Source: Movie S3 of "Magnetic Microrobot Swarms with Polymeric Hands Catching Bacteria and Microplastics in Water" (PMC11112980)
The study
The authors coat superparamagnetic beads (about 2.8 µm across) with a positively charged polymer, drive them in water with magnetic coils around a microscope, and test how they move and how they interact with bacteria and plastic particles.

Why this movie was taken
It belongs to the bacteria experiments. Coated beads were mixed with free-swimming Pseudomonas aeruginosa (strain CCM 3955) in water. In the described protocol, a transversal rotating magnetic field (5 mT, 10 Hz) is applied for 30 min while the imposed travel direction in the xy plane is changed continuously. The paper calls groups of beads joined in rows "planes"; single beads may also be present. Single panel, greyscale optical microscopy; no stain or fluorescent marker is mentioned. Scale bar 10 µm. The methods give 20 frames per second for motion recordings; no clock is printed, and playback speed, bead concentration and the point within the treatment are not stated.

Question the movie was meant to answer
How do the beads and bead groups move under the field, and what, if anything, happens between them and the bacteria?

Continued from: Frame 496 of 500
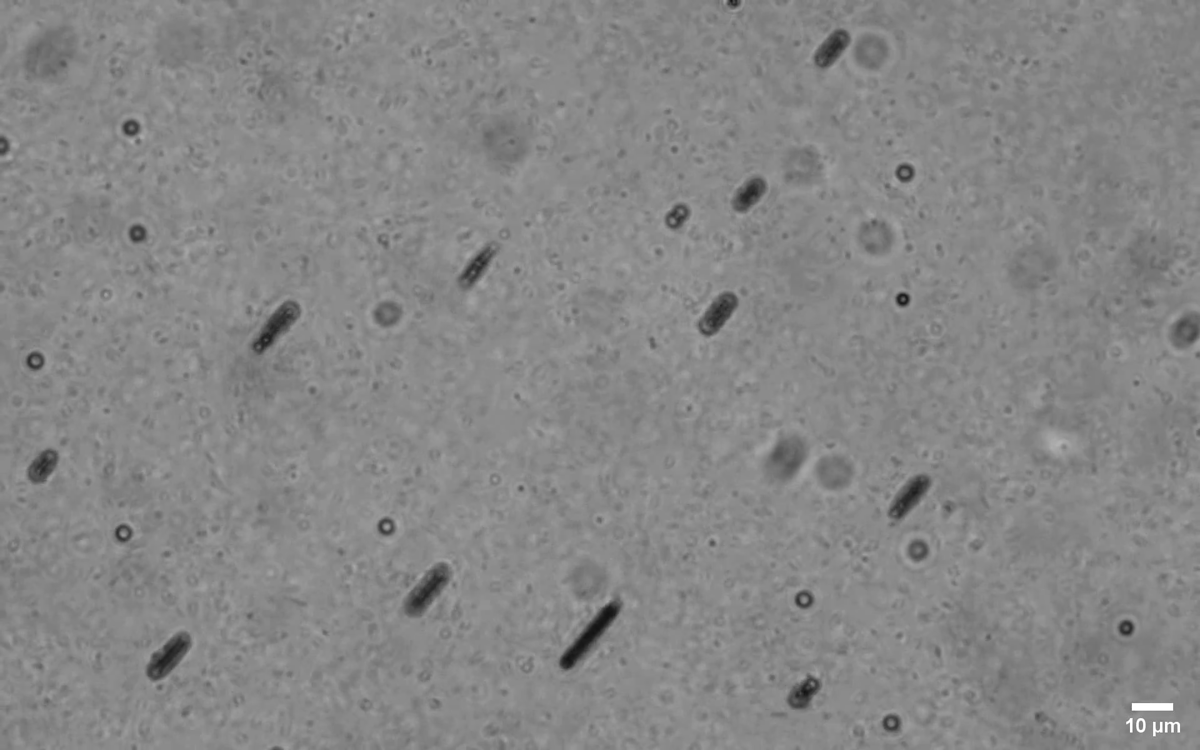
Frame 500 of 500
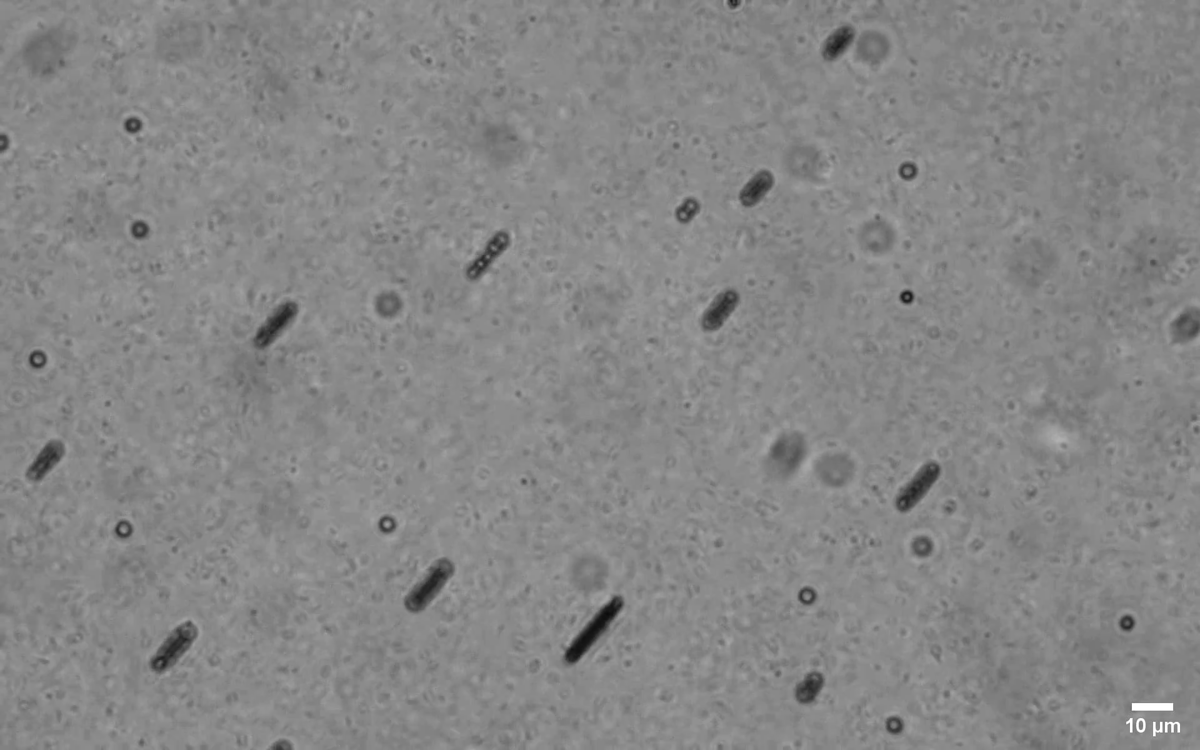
The field keeps the bead planes rolling end over end on the same course to the close: most groups advance about 1-3 µm and in-focus singles about 1 µm, with no visible joining or shedding. The five-bead row flips between a dark, compact form and a clear line, while the largest plane's length keeps fluctuating between about 22 and 27 µm. At this sampling those flips show turning but not its rate. The fast pair stays about 18 µm behind the group ahead, now moving at a similar pace.

The short group whose uneven outline I left open to attached cells briefly resolves into several distinct beads, then closes into a smoother shape, so bead packing explains that unevenness better.

The movie therefore supports steerable rolling, dipolar growth of bead groups, and planes that drag the water and most of its bacteria-sized specks along with them. It does not show stable capture of *P. aeruginosa* or clear thinning of the specks; small cells on the coating could go unresolved, and clearance over the full 30 min cannot be judged from this clip.

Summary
Superparamagnetic beads attract one another as field-induced dipoles. The rotating field probably turns these assemblies end over end as upright planes that roll along their long axes at about 0.4-0.5 µm per frame (8-10 µm/s at the stated 20 frames per second; the clip would then last 25 s).

Groups already existed at frame 1. The field turned them about 60° and partly back (1-64), then about 80° (64-127), and held a nearly steady course until about 341. Turns of about 65° (341-386), 45-50° (386-408), 110° (408-431) and 75° (431-465) followed, then a steady course. Followed planes stayed intact and some grew: two took up singles (near 100), one met a single at its tip (181-207), a cluster joined a four-bead row (207-229), two groups formed a line of about 28 µm (341-366), and a pair probably joined a row (431-465).

The water moved with them: bacteria-sized specks drifted mostly 0.2-0.3 µm per frame along the groups' course, turning at every turn. One small non-magnetic body accompanied a group, separated (127-156), overtook it (181-207), fell behind, returned to apparent contact (289-316) and slid forward along its flank before leaving view.

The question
The movie answers the movement question clearly. Bead groups roll along the imposed direction, turn together and collect other beads (near 100, 229, 366, 465). Larger assemblies are not consistently faster, since some pairs outpace larger groups (366, 465).

For bacteria it shows transport but not capture. Specks drift fastest close to the groups and about half as fast beyond 40 µm, so the planes drive the flow. Some specks, probably *P. aeruginosa*, swim straight across or against it, one at about 40 µm/s (192-200). None was followed onto a bead, and their number did not clearly fall. The small body is unidentified and moved around its group rather than staying fixed to it. Unresolved cells on the coating, or removal over 30 min, are not excluded.

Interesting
1. The planes stir the water over tens of micrometres and carry most specks along. Fluid that moves with a collector may bring fewer cells to it than its speed suggests, so cells' own swimming could make most encounters. The drift and its fall with distance are measured; the consequence is a guess. Motile and non-flagellated labelled cells with the same beads would test it.

2. The small body left its group, returned and overtook it. Flow around a rolling plane may trap particles temporarily without adhesion, making encounters longer. I am moderately confident of entrainment and unsure that the body is a cell. Tracer particles and uncoated beads would separate flow from adhesion.

3. In similar beads larger wheels roll faster (PMC4725760), yet here some pairs were among the fastest. Height above the surface may set speed, and so which cells are met. The speed differences are clear; the cause is a guess. Three-dimensional tracking of beads and labelled cells would test it.

